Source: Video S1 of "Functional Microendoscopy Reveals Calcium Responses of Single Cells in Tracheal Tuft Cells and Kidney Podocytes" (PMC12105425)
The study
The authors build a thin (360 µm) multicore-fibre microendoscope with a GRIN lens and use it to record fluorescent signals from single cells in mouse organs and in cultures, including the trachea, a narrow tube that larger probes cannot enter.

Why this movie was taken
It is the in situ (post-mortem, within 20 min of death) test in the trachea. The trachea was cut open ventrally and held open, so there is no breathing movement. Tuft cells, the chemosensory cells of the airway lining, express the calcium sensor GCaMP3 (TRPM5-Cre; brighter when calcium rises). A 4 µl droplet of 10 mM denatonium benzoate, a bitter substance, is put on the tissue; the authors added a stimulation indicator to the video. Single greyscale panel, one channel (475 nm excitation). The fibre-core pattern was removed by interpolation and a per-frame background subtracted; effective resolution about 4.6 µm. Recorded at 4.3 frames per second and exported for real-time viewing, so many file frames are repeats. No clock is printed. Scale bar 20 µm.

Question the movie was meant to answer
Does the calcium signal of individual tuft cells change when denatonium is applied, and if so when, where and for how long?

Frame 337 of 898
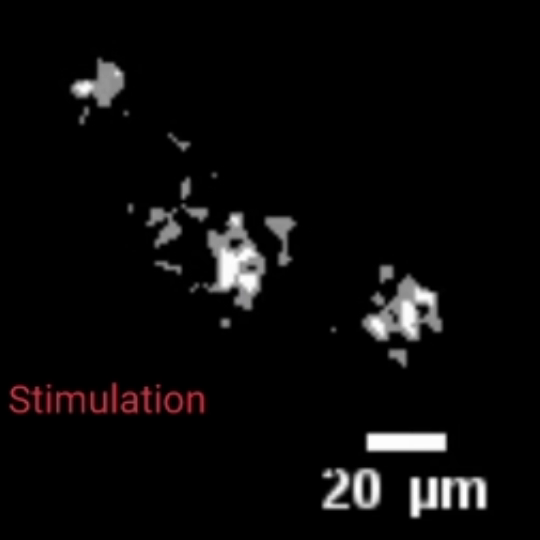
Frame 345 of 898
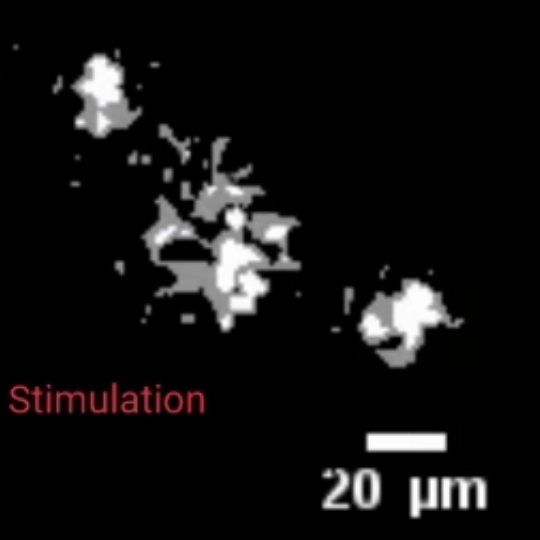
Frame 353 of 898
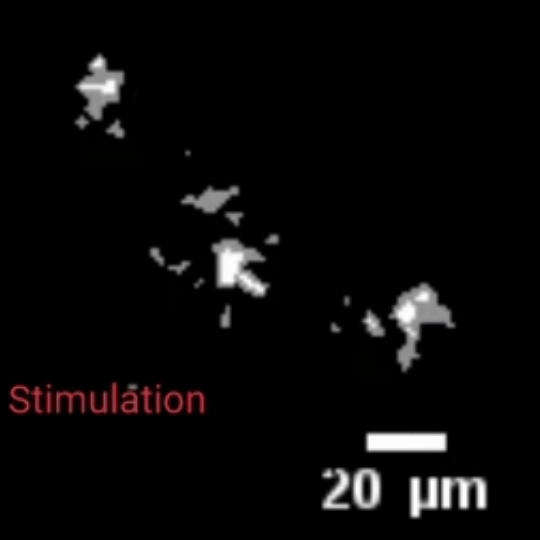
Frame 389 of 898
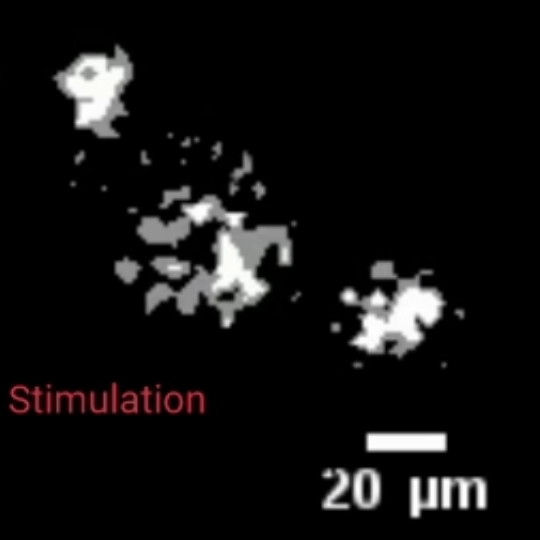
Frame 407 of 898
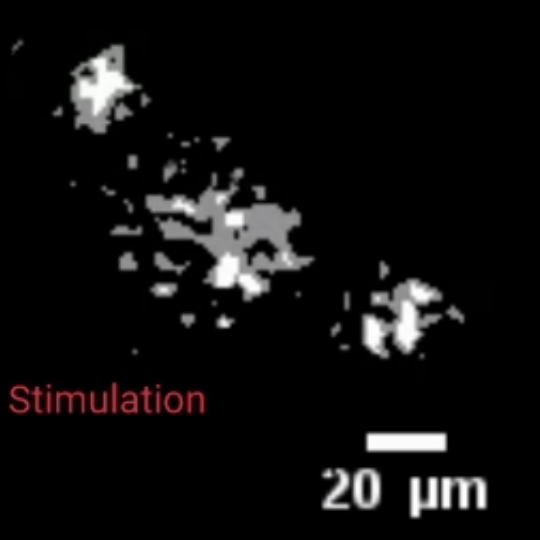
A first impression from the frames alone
A fourth, previously uncounted responder that is silent before denatonium and recurs in one fixed place afterwards. Seen: in the sampled frames a compact spot appears at the same place at 337, 345 (joined to the neighbouring signal), 353, 382, 389, 407, 411, 433, 449, 473, 484, 503, 525, 535, 560, 611, 636, 645, 713 and 840, with small traces at 687 and 738. It has a bright core at 407 and 433. It is absent from all sampled pre-stimulus frames, including the bright frame 1 and the shared flash at 153, and from 280, 306 and 331. It is missing again at 865 and 891. Inference: random flicker should not return to one place, and a shared brightening alone should have shown it at 153. It may be a tuft cell with very low resting calcium that joins the response roughly a second after the main body and stays detectable after the main response wanes. The notes refused to count new responders because the dim fragments change place; this one does not. Caveats: it is near the detection limit and smaller than the 4.6 µm resolution, and a focus shift at droplet application could also reveal it.

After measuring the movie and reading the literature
Fixed spot after bitter stimulus, probably not a cell
A tiny spot near responding airway tuft cells lights up far more often after a bitter droplet, always in one place, but it is about the size of one optical fibre, was lit now and then before the droplet, and mostly brightens with the tissue around it, so it cannot be counted as a fourth cell.

The tests that would settle this, an unclipped core trace, a core gain map and a tuft-cell marker, cannot be run on the published files. The claim concerns one spot in one movie.

Tuft cells in a mouse trachea were given a bitter droplet, and the first reader proposed a fourth responder: a small spot beside the central group, silent before and recurrent afterwards.

The spot is real. It is lit in 3 of 35 exposures before the stimulus label, 37 of 45 during the main response, 19 of 25 late and 0 of 6 at the end. It keeps its place within about 0.3 µm and changes most of 63 sites, although a stricter shift test gives only 7 of 120.

Three details fail. It was not silent (lit at 35, 41, 141), did not begin at 337 (lit at 293, 315, 321), and its lag behind the main body is about half a second, which a threshold could produce.

Is it a cell? Its diameter, 2.5 µm, is below the core spacing, about 3.45 µm. That alone decides nothing, since a real 1 µm bead also lights one core. More telling, its brightness follows the group (0.61, then 0.86), the group's southern edge brightens and relaxes with it, and 4 other one-core sites of 30 switch on in the same way. In the less clipped Figure 1c its position lies in a dim skirt, with no isolated dot I could align. I therefore favour a near-threshold core sampling blurred light from responding cells, at about even odds. The mechanism is inferred.

The evidence against this is substantial. Every neighbour-based model leaves a late excess: 0.51 predicted, 0.76 seen, and they wrongly predict 0.40 at the end, where none is seen. At matched southern-edge brightness it is lit in 1 of 15 before and 5 of 5 late. Most points at equal distance stay dark, and Figure 4f does show a bright unlabelled dot at the matching place. A dim fourth cell or a small local displacement could explain these better. Northern areas dim while the south gains, but the other two cells show no common shift.

The paper reports the denatonium response but never counts or traces this spot. A further responder would be ordinary: 83 of 86 tuft cells respond in intact trachea. The spot should not be counted as a fourth responder without raw core data.

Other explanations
1) Tissue or focus displacement with the droplet, alone or with spill-over: about 22%. For: northern resting-bright areas lose light while the south gains; the dim-fragment centroid (main body masked) moves about 18 px (4.7 µm) in y; the north is already dimmer at 241-300; a shift could change one core's input without matching neighbour totals. Video 2 shows a shift-like dipole. Against: the southern share relaxes as the cells decline; lower-right and upper-left cells show no common translation.

2) A fourth dim tuft cell, or part of one: about 22%. For: fixed place, strongest of 63 sites, late excess unexplained by neighbours in every model; a small source can light one core; Figure S2 shows a few tuft cells lying close together. Against: lit 3/35 before; other cells here cover many cores; tracks its surroundings; 4 similar one-core sites, which would all have to be cells too or spill-over; 0/6 at the end; no marker.

3) A permanently hot core or random flicker: under 4%; rarely lit before, including in bright exposures 1 and 149, and does not wander.

4) Compression or repeats: under 2%; repeats were removed.

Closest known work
Nearest opened: PMC10396310 (passages). In explanted mouse trachea with Trpm5-GCaMP6f, 83 of 86 tuft cells responded to 10 mM denatonium. Same: cell type, stimulus, sensor family. Differs: cells were identified individually, no fibre bundle; its succinate-evoked wave through other epithelial cells would not show here, where only tuft cells carry the sensor.

PMC12105425 (opened, source): the denatonium response in this movie; the spot is only an unlabelled dot in 4f.

PMC9246383 (opened passages): Trpm5-GCaMP3 tracheae, graded denatonium rise from 1 to 20 mM in individual cells.

PMC11724094 (opened passages): ATP release by tuft cells through Trpm5; context only.

PMC6586933 (abstract only): 39% of ATP-responsive rat tracheal epithelial cells respond to denatonium.

PMC6179396 (abstract only): fibre-bundle core spacing under-samples small features.

Left as new: nothing established. Only the late excess of one core-sized spot in one movie is unreported.

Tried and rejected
- Random flicker: rejected by fixed centroid and 63-site comparison.
- Permanently hot core: rejected, 3/35 lit before.
- Spill-over measured by neighbour brightness alone, with and without the southern edge: fits the main response, fails for the late phase and the end.
- Symmetric halo: rejected, most southern points at 15 µm stay dark.
- Rigid shift of the whole field: not supported by the other two cells; a local shift is not excluded.
- Size as proof against a cell: withdrawn, a bead lights one core.
- Uniqueness: rejected for switching on (4 other one-core sites), kept for late persistence.
- Second spot at (190,317): intermittent and later.
- Video 2 as control: unusable.
- First run of the southern-edge script failed after its correlations and was repeated.

